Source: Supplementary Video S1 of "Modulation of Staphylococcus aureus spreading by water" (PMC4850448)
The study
The authors grow S. aureus, a bacterium without flagella, on tryptic soy medium set with agarose. They use microscopy, mutants and reporter strains to ask how its colonies spread over the surface.

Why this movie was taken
It is the earliest of three movies of wild-type strain HG001 colonies, filmed 20 min after inoculation; the others are at 2.5 h and 4 h. Two microlitres of bacteria were placed on a 25-ml plate containing 0.4% agarose (TSA-0.4). The view is phase contrast at 400x, recorded with a camera on the microscope. There is no fluorescent marker; grey tones are optical contrast only. It is a single panel with a round field of view on black. A graduated scale with upside-down numbers crosses the top; its calibration is not given. No clock is printed, and the frame interval and real duration are not stated.

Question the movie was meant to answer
Soon after inoculation, how are the bacteria arranged in the colony, and do they move; if so, in what way?

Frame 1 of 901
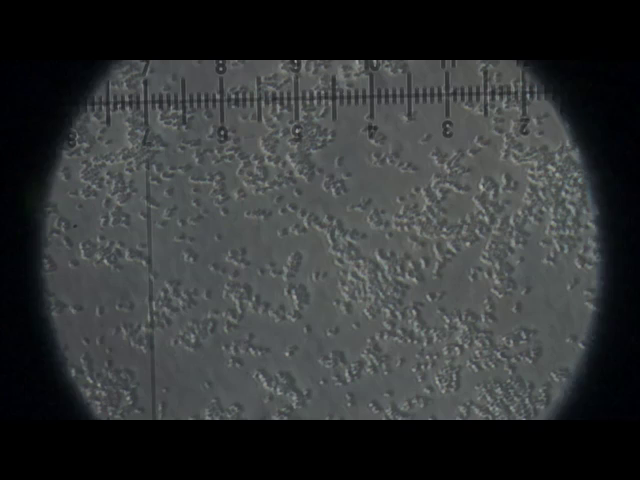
The system is a young *Staphylococcus aureus* colony on soft, wet agarose: round cells about a micrometre across, without flagella, sitting in whatever liquid film remains between gel and air. From other work, staphylococci divide in successive perpendicular planes, and daughters often stay attached until wall hydrolases split them, so they tend to form clumps. Colonies can nevertheless spread on soft media, helped by phenol-soluble modulins, surfactant peptides switched on by agr quorum sensing as the population becomes dense. The movie asks what precedes that: whether cells move at all soon after plating, and whether any movement is Brownian jiggling, drift with liquid, pushing by growth or something more directed.

At 20 min the bacteria form an open, patchy cover rather than a continuous colony. Single cells and apparent pairs lie among small clumps, short strings and looser rafts, with bare agarose between them; the densest patches hold closely packed cells, though most of the cover looks only about one layer deep. Twenty minutes allows roughly one division at most, so this pattern probably reflects the inoculum and how the drop settled and soaked in more than growth. Surfactant is probably still scarce. One frame cannot show whether these cells are stuck or free to move.

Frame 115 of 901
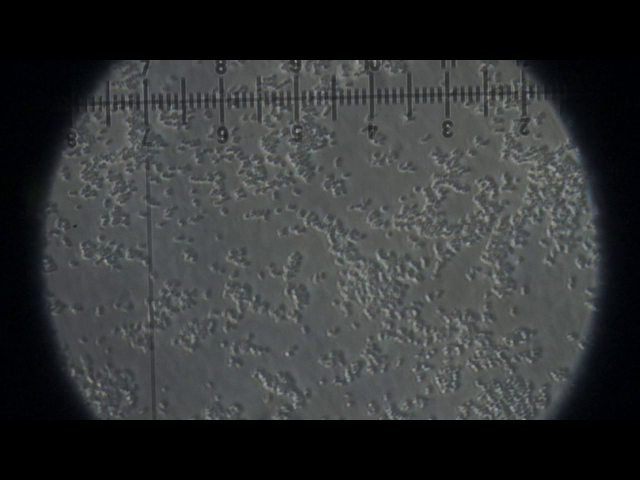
The bacteria already behave in two ways. Most of the packed rafts, the ring and some lone cells and pairs keep their places to within a small fraction of a cell width, so they are probably held by adhesion to the gel or by capillary forces in a thin film. Other cells, mainly lone cells, pairs and loosely attached cells at clump margins, jiggle in small irregular steps. In the gap beside the large raft one pair shifts by about two thirds of a cell width, two other pairs turn by roughly 30 degrees, and a small cell beside a loose clump crosses to the tip of the raft's nearby arm.

Fixed cells in the same frames do not share these movements, so stage shift or focus flicker cannot explain them. Random steps and turns in cocci without flagella fit Brownian motion in liquid, damped by the nearby gel. No division is visible, and the packed patches do not push outward.

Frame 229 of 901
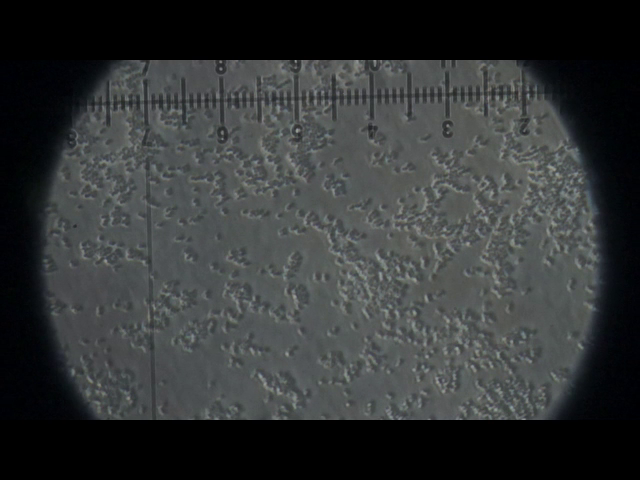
The loose bacteria keep wandering while their held neighbours stay put. The pair in the gap beside the large raft shifts by most of another cell width, another pair there turns by about 50 degrees, and the small cell that had reached the tip of the raft's arm comes away from it and lies alone on open agarose. These changes add up over time instead of coming and going around one brightness level, which is what a random walk does and flicker does not.

The packed interiors of the rafts change much less than these exposed cells. Neighbours crowding on all sides, contact with the gel and links to sister cells probably hold them, whereas cells with open liquid around them are freer to jiggle. Some lone cells are nevertheless fixed, so local contact with the gel or a thinner film must also matter. No outward growth is visible.

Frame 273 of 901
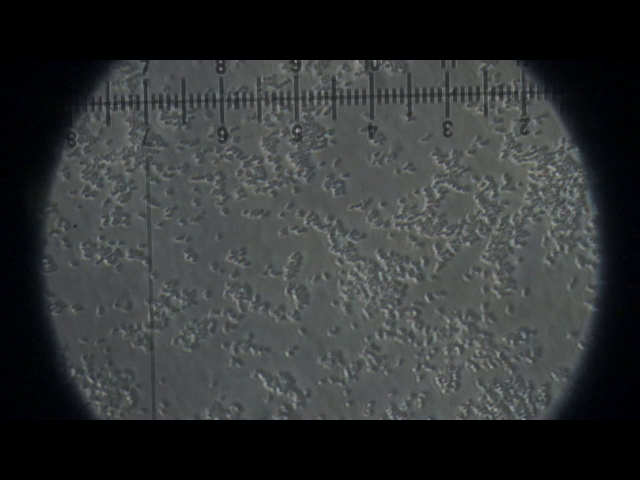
The mixed state continues: the ring around bare agarose and most of the large raft hold their shape, while loose cells near them jiggle and turn. One lone pair in the gap beside the large raft swings by more than 30 degrees, a lone cell in the sparse part of the field shifts by about a quarter of a cell width, and the small cell freed from the arm stays loose in the gap. The fixed ring means that the liquid is not sweeping everything along or pulling neighbours together quickly, but the jiggling means there is enough of it for some cells to move.

Within the densest raft, cells change brightness without being followed to a new place. This raft lies at the poorly resolved edge of the field, so the clearest evidence for Brownian motion comes from the lone pairs, not from its interior.

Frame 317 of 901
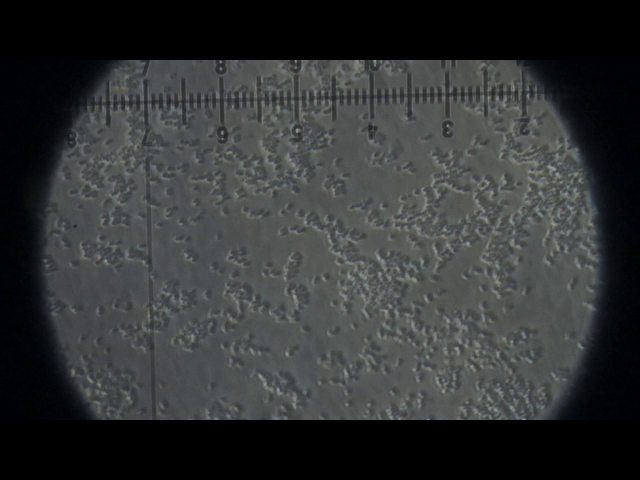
Loose pairs turn while held cells keep their tilt, and this is a clear sign of rotational Brownian motion. In the gap beside the large raft, one pair swings by about 70 degrees, another tilts by about 20 degrees, and a third, elongated one rocks upright and back, so that its tilt at the end looks unchanged although it moved in between. A free doublet would turn within seconds; these turn, but more slowly and in jerks if the movie plays in real time, as expected for bodies lying close to the gel in a shallow liquid layer.

A few lone cells and pairs elsewhere keep both place and tilt through the same frames. They are probably held over a broad contact, by adhesion or by a film pressing them onto the gel. No division or outward spread is visible.

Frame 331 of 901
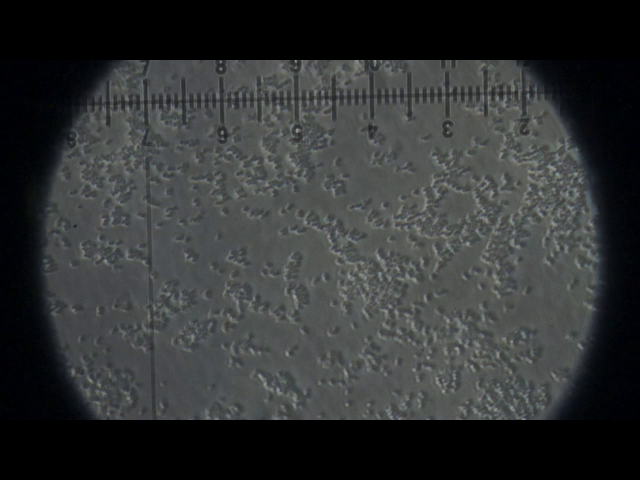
The loose bacteria move only a little over this short interval. One lone body that had been jiggling beside a clump in the sparse part of the field comes to touch the clump's margin, and a pair in the gap beside the large raft turns by some 20 degrees. Such a contact needs no attraction or active approach: a cell that wanders at random next to a clump will sometimes meet it.

Along most of the large raft's margin cells keep their places, so open space on one side is not enough to set a cell loose. Contact with the gel, a thin film or attachment to sister cells probably holds them. The interval is about half a second at ordinary video rate and says nothing about growth.

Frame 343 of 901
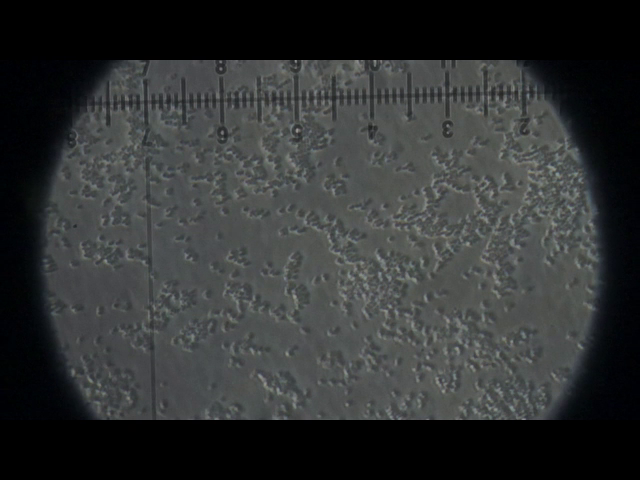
A wandering lone body is now lodged against the clump it had reached, so random motion has added a cell to the clump's margin. Other loose pairs in the gap beside the large raft rock and shift by a small fraction of a cell width, more than fixed cells in the same frames do. The narrow, chain-like arms linking the ring to neighbouring clumps neither break nor bend visibly.

Those arms have few neighbours to brace them, so their stillness suggests contact with the gel, a thin liquid film or attachment between sister cells. Inside the large raft, cells brighten and dim without a traceable exchange of places; crowded cells there also show the most focus and compression flicker. Division and outward spread cannot be judged at this timescale.

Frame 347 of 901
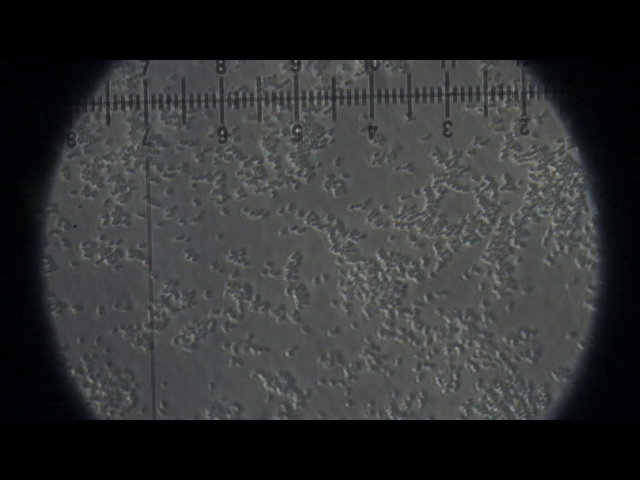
Loose pairs move only slightly over these four frames, and the large raft, its finger-like extensions and most single cells keep their places. One lone pair in the gap beside the large raft shifts by less than a tenth of a cell width and tilts a little, which is more than fixed cells nearby show. At ordinary video rate this is little more than a tenth of a second, so a small step is all that hindered Brownian motion would produce.

Inside the raft, cells change brightness about as much from one frame to the next as across the whole interval. That is mostly image flicker, and it gives no sign of sliding or flow through the raft. Growth cannot be judged on this timescale.

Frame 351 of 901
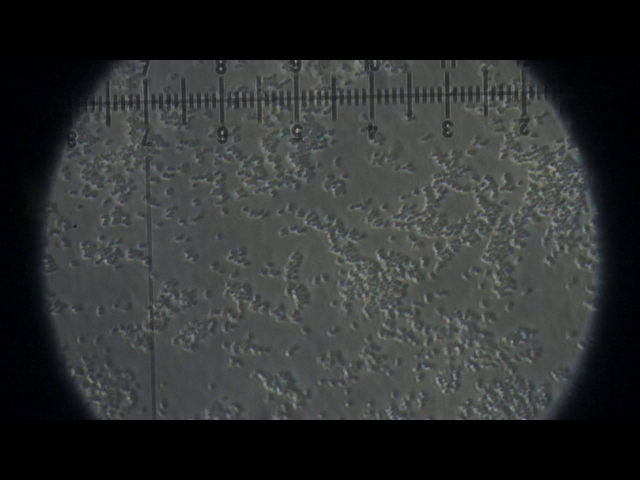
The bacteria show almost no movement over these four frames: the rafts, the single cells and pairs between them, and the open agarose keep their arrangement, and loose pairs shift by no more than about a twentieth of a cell width. This is too brief to sort cells into held and loose, or to reveal growth.

One small clump at the edge of a loose raft looks brighter and less sharply resolved than its neighbours, probably because some of its cells sit on top of others, out of the focal plane. Such cells would have little direct contact with the gel and would have to be held by sister-cell attachment or by liquid drawn up around the clump. They stay in place here, but only a longer interval could show whether they are more loosely held than the single layer around them.

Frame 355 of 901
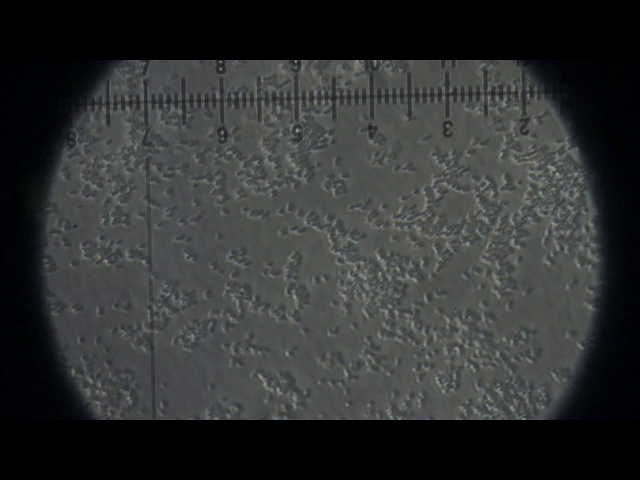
One lone pair in the gap beside the large raft continues to turn, by about ten degrees over these four frames, while the large raft, its finger-like arms and the ring around bare agarose keep their arrangement. No cell jumps and no group is swept along by a burst of flow. A small rocking step in one pair, with its fixed neighbours unchanged, is what Brownian motion looks like on so short a timescale.

Within the large raft, a few cells differ in brightness but keep the same neighbours, and the change is no larger than the flicker between adjacent frames. Jiggling inside the raft therefore cannot be judged here, nor can slow drift or growth.

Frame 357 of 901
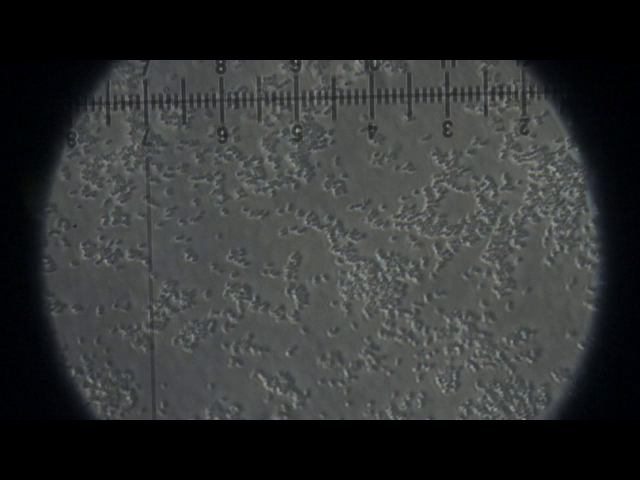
The bacteria did not visibly change over these two frames: the large raft, the paired rows at its upper margin, the ring around bare agarose and the lone cells beside them keep their places. No cell jumps and no group is swept along. At ordinary video rate the interval would be under a tenth of a second, too brief for the loose pairs to take a step that stands out from image noise, so this stillness does not mean that they are held.

Within the large raft, small brightness differences appear without any cell changing neighbours. They are no larger than the usual flicker between frames. Growth cannot be judged over so short a time.

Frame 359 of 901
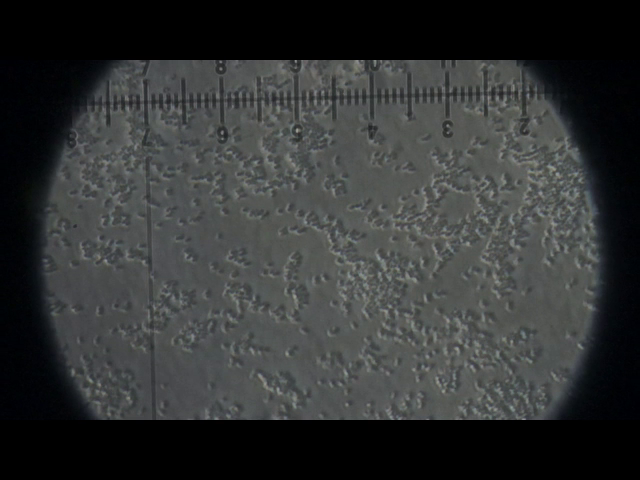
The bacteria did not visibly change over these two frames: the large raft, the parallel rows at its upper margin, the ring around bare agarose and the single cells and pairs in the gaps all hold the same arrangement. This rules out only a sudden event, such as a burst of liquid flow or a clump snapping apart. If the movie runs at video rate, even the loose, jiggling pairs would move too little in this time to be told apart from fixed ones.

Inside the large raft, a few cells differ slightly in brightness but keep the same neighbours, and the difference is no larger than ordinary frame-to-frame flicker.

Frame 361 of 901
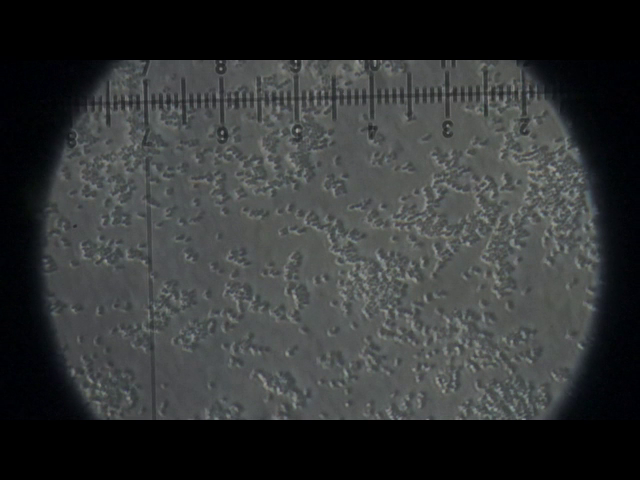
The bacteria did not visibly change over these two frames. In the sparser part of the field, away from the large raft, the small clumps, short rows, pairs and lone cells all keep their spacing and tilt, and no cell leaves a clump or crosses the bare agarose. The slight change in tone and sharpness there affects cells and empty agarose alike, so it comes from the image rather than from cells moving.

This sparse area contains both held and loose cells, but two frames are too brief to tell them apart if the movie runs at video rate. The interval rules out only a sudden jump or surge of liquid, and growth stays open.

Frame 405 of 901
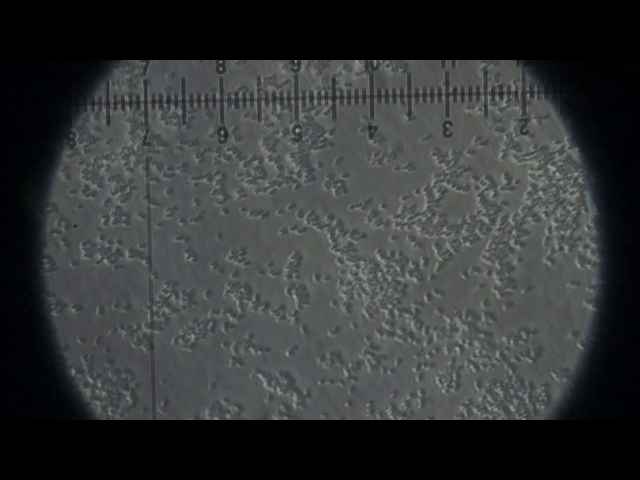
Loose cells and pairs turn and shift again over this longer interval. A lone pair near the edge of the field beside the large raft swings from nearly upright to lying flat, a turn of roughly 70 degrees, and another pair in the gap also reorients. A body beside a loose clump is now separated from it by clear agarose. Fixed lone cells in the same frames do not shift or turn, so this is movement of particular cells in liquid. Turns of this kind without travel in one direction fit Brownian motion.

The ring, the arms and most of the raft interiors hold their pattern, so the loose cells are a minority among cells still held by the gel, the film or their neighbours. No division or outward push is visible, and the interval is probably too short to judge growth.

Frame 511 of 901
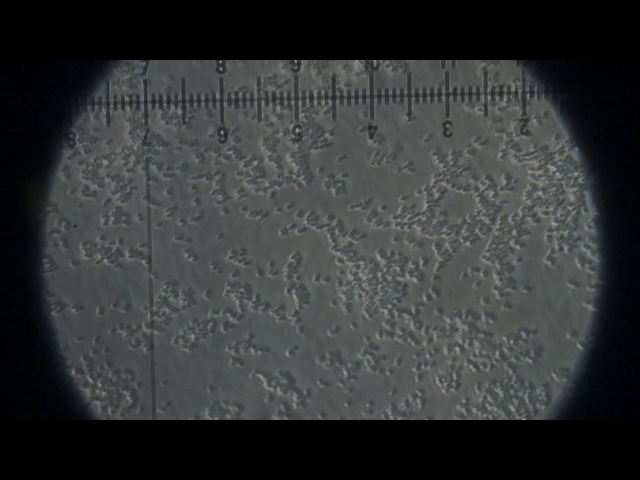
The loose bacteria wander further, and their margins with the rafts are being rearranged. A pair in the sparse area shifts by about half a cell width toward a neighbouring clump, another beside the large raft turns by nearly 80 degrees, and cells hanging from one of the large raft's arms fold against it. Fixed lone cells and most of the ring stay put.

A second, quieter movement also shows. Several small groups and pairs, but not the fixed cells, have been creeping the same way, away from the large raft's side of the field, by less than a tenth of a cell width in this interval. Because fixed cells do not share it, stage drift cannot be the cause; a weak flow in the liquid film or slow rearrangement of linked cells could be. Brightness inside the large raft still fluctuates without traceable exchange of neighbours. No growth is visible.

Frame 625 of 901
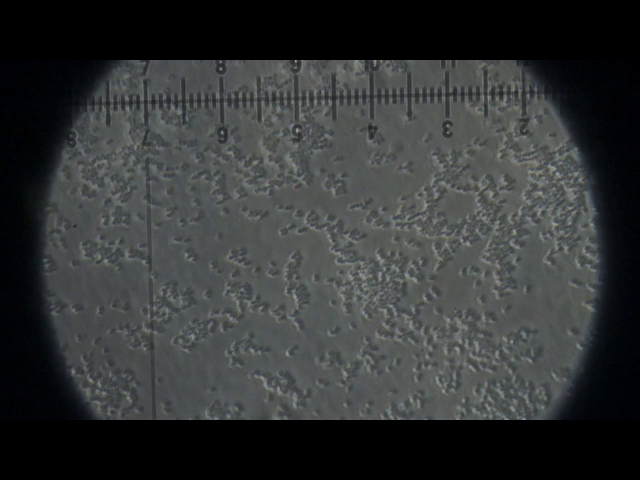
A wandering pair in the sparse area comes into contact with a clump and becomes the end of a chain, so random motion is slowly joining cells to their neighbours. Capillary attraction through the film or sticky cell walls could then keep them together. Beside the mid-field raft, cells that lay separately are lining up into a more continuous string, while lone pairs in the gap beside the large raft turn and shift by up to a third of a cell width.

Over tens of frames the spread of these loose pairs grows about in proportion to elapsed time, as in a random walk. If one coccus is about a micrometre wide and the movie plays in real time, they move some tens of times more slowly than a coccus in open water, so the gel and a shallow film probably hinder them. Many other cells, and most of the ring, remain fixed. Growth is not visible.

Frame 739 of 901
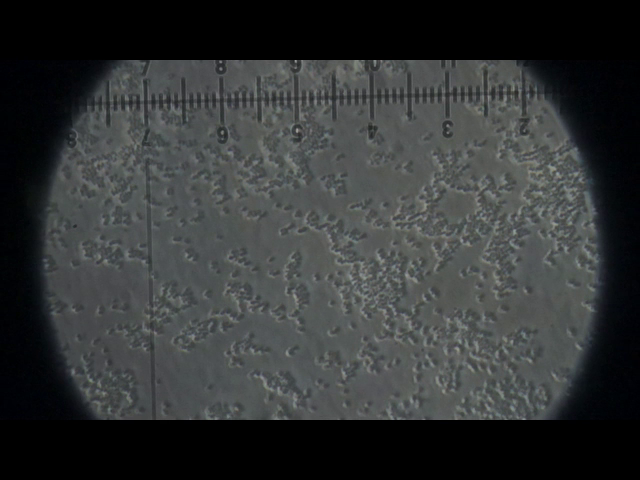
The loose bacteria keep jiggling, and the string beside the mid-field raft becomes more continuous. Lone pairs in the gap beside the large raft shift by about a third to two fifths of a cell width, one turning by about 90 degrees, and the last body of the newly joined chain in the sparse area swings while its base stays attached. The ring, the bright stacked clump and several lone cells do not move.

The small groups that are not fixed also continue their slow creep in one shared direction. So the colony holds at once fixed cells, cells jiggling at random and groups edging along together. This is probably what a shallow, uneven liquid film allows. In related work water accumulates in HG001 colonies and is enough to flow out of a tilted one after 3 h (PMC7026375); a deeper film would probably release more of the cells held here, but this movie cannot test that.

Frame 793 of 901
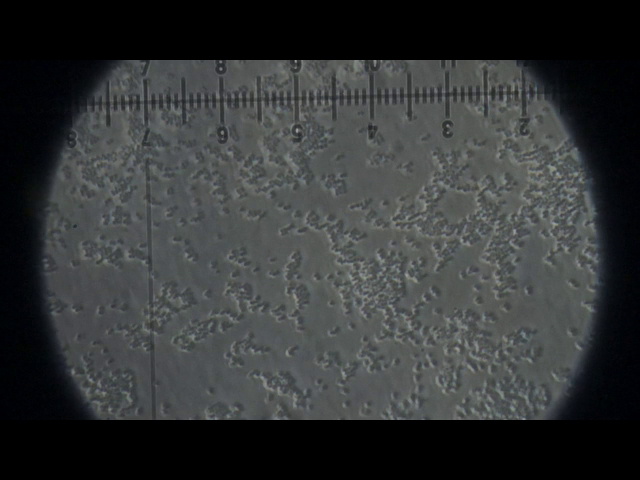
A loose subpopulation goes on moving among held cells. In the gap beside the large raft one pair shifts by more than a third of a cell width and turns by about 30 degrees, and a lone cell in the sparse area moves by a similar distance and reorients. Fixed lone cells shift by less than a tenth of a cell width over the same frames, and the large raft, its arms and the ring keep their outlines.

The loose cells reverse direction and turn either way instead of heading anywhere, so nothing suggests propulsion of their own. They are mostly cells with open liquid around them or at a clump's edge. Cells inside crowded or poorly focused patches may jiggle too, but cannot be followed one by one. Growth is not visible.

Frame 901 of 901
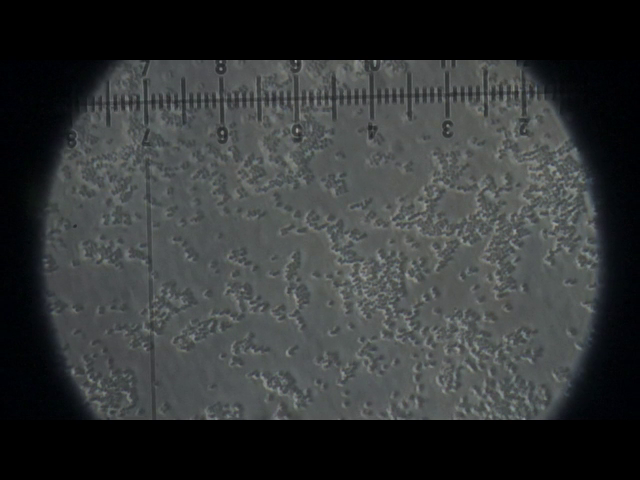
The bacteria end as a patchy, mostly single layer in which many cells are held and others jiggle. Over this last stretch one lone pair in the gap beside the large raft shifts by about two thirds of a cell width, another turns by about 40 degrees, and two lone bodies at the far side of the field move apart. In the sparse area separate pairs come to lie in a row. The ring, most of the large raft and several lone cells keep their places, so this is movement of particular cells and not of the image.

For the movie's question, the cells are thinly scattered and the loose ones move mainly by random steps and turns, as Brownian motion would give. A slow creep of some small groups in one direction, less than a tenth of a cell width in this stretch, comes on top. No front advances. Later spreading would probably need more liquid, surfactant or pressure from growth to release the cells still held.

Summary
*S. aureus* has no flagella, so how far its cells can move on a gel depends largely on liquid, adhesion and pushing by growth. About 20 min after plating, HG001 forms a patchy, mostly single layer: lone cells, pairs, short strings, rings and crowded rafts with bare agarose between them. This pattern probably reflects how the drop settled more than growth.

The cells are a mixture. Most of the rafts, the ring and some lone cells stay fixed to a small fraction of a cell width throughout. Loose cells, pairs and clump margins, covering roughly a tenth to a fifth of the cell area, jiggle and turn from the first frames on. Their spread grows about in proportion to time over tens of frames, as in a random walk, while fixed cells beside them stay at the noise level. Some wandering cells leave clumps and others join them, so chains become more continuous. Small groups also creep slowly in one shared direction, commonly by about half to one cell width over the whole movie.

A shallow, uneven liquid film probably lets some cells move and leaves others held by adhesion or capillary forces. The movie lasts about 30 s only if it plays at ordinary video rate in real time; the true duration is unknown.

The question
The bacteria are sparsely arranged in scattered clumps, strings and rafts, mostly one layer deep, not a continuous colony (frame 1). Many of them do move, mainly by Brownian jiggling and turning in place: a lone pair swings from upright to flat between frames 361 and 405, and another wanders about one and a half cell widths by frame 901. Cells do cross short stretches of open agarose, as when one leaves a raft's arm by frame 229 and a wandering pair joins a clump by frame 625. No front advances and no cell shows sustained propulsion. The movie cannot separate capillary pinning from adhesion, and without a known frame interval it gives no true speed.

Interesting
1. Held and loose cells side by side. The contrast is certain, its cause is not: film depth, adhesion or sister-cell attachment could each decide which cells move. Comparing killed cells and cocci-sized beads, with film depth measured by dye, would tell.

2. A slow shared creep. About a third of the groups that could be tracked shifted by more than a quarter of a cell width, nearly all toward the same side, while fixed cells did not. Weak flow in the film is a likely cause and might foreshadow later flow, but relaxation of linked rafts is possible. Tracer beads in the liquid and a longer recording would separate them.

3. Random encounters that build chains. A lone body joins a clump by frame 343 and a pair joins another by frame 625. Capillary attraction, sticky cell walls or chance could keep them there. Tracking many contacts at known frame rate, in strains with altered cell walls, would test this.

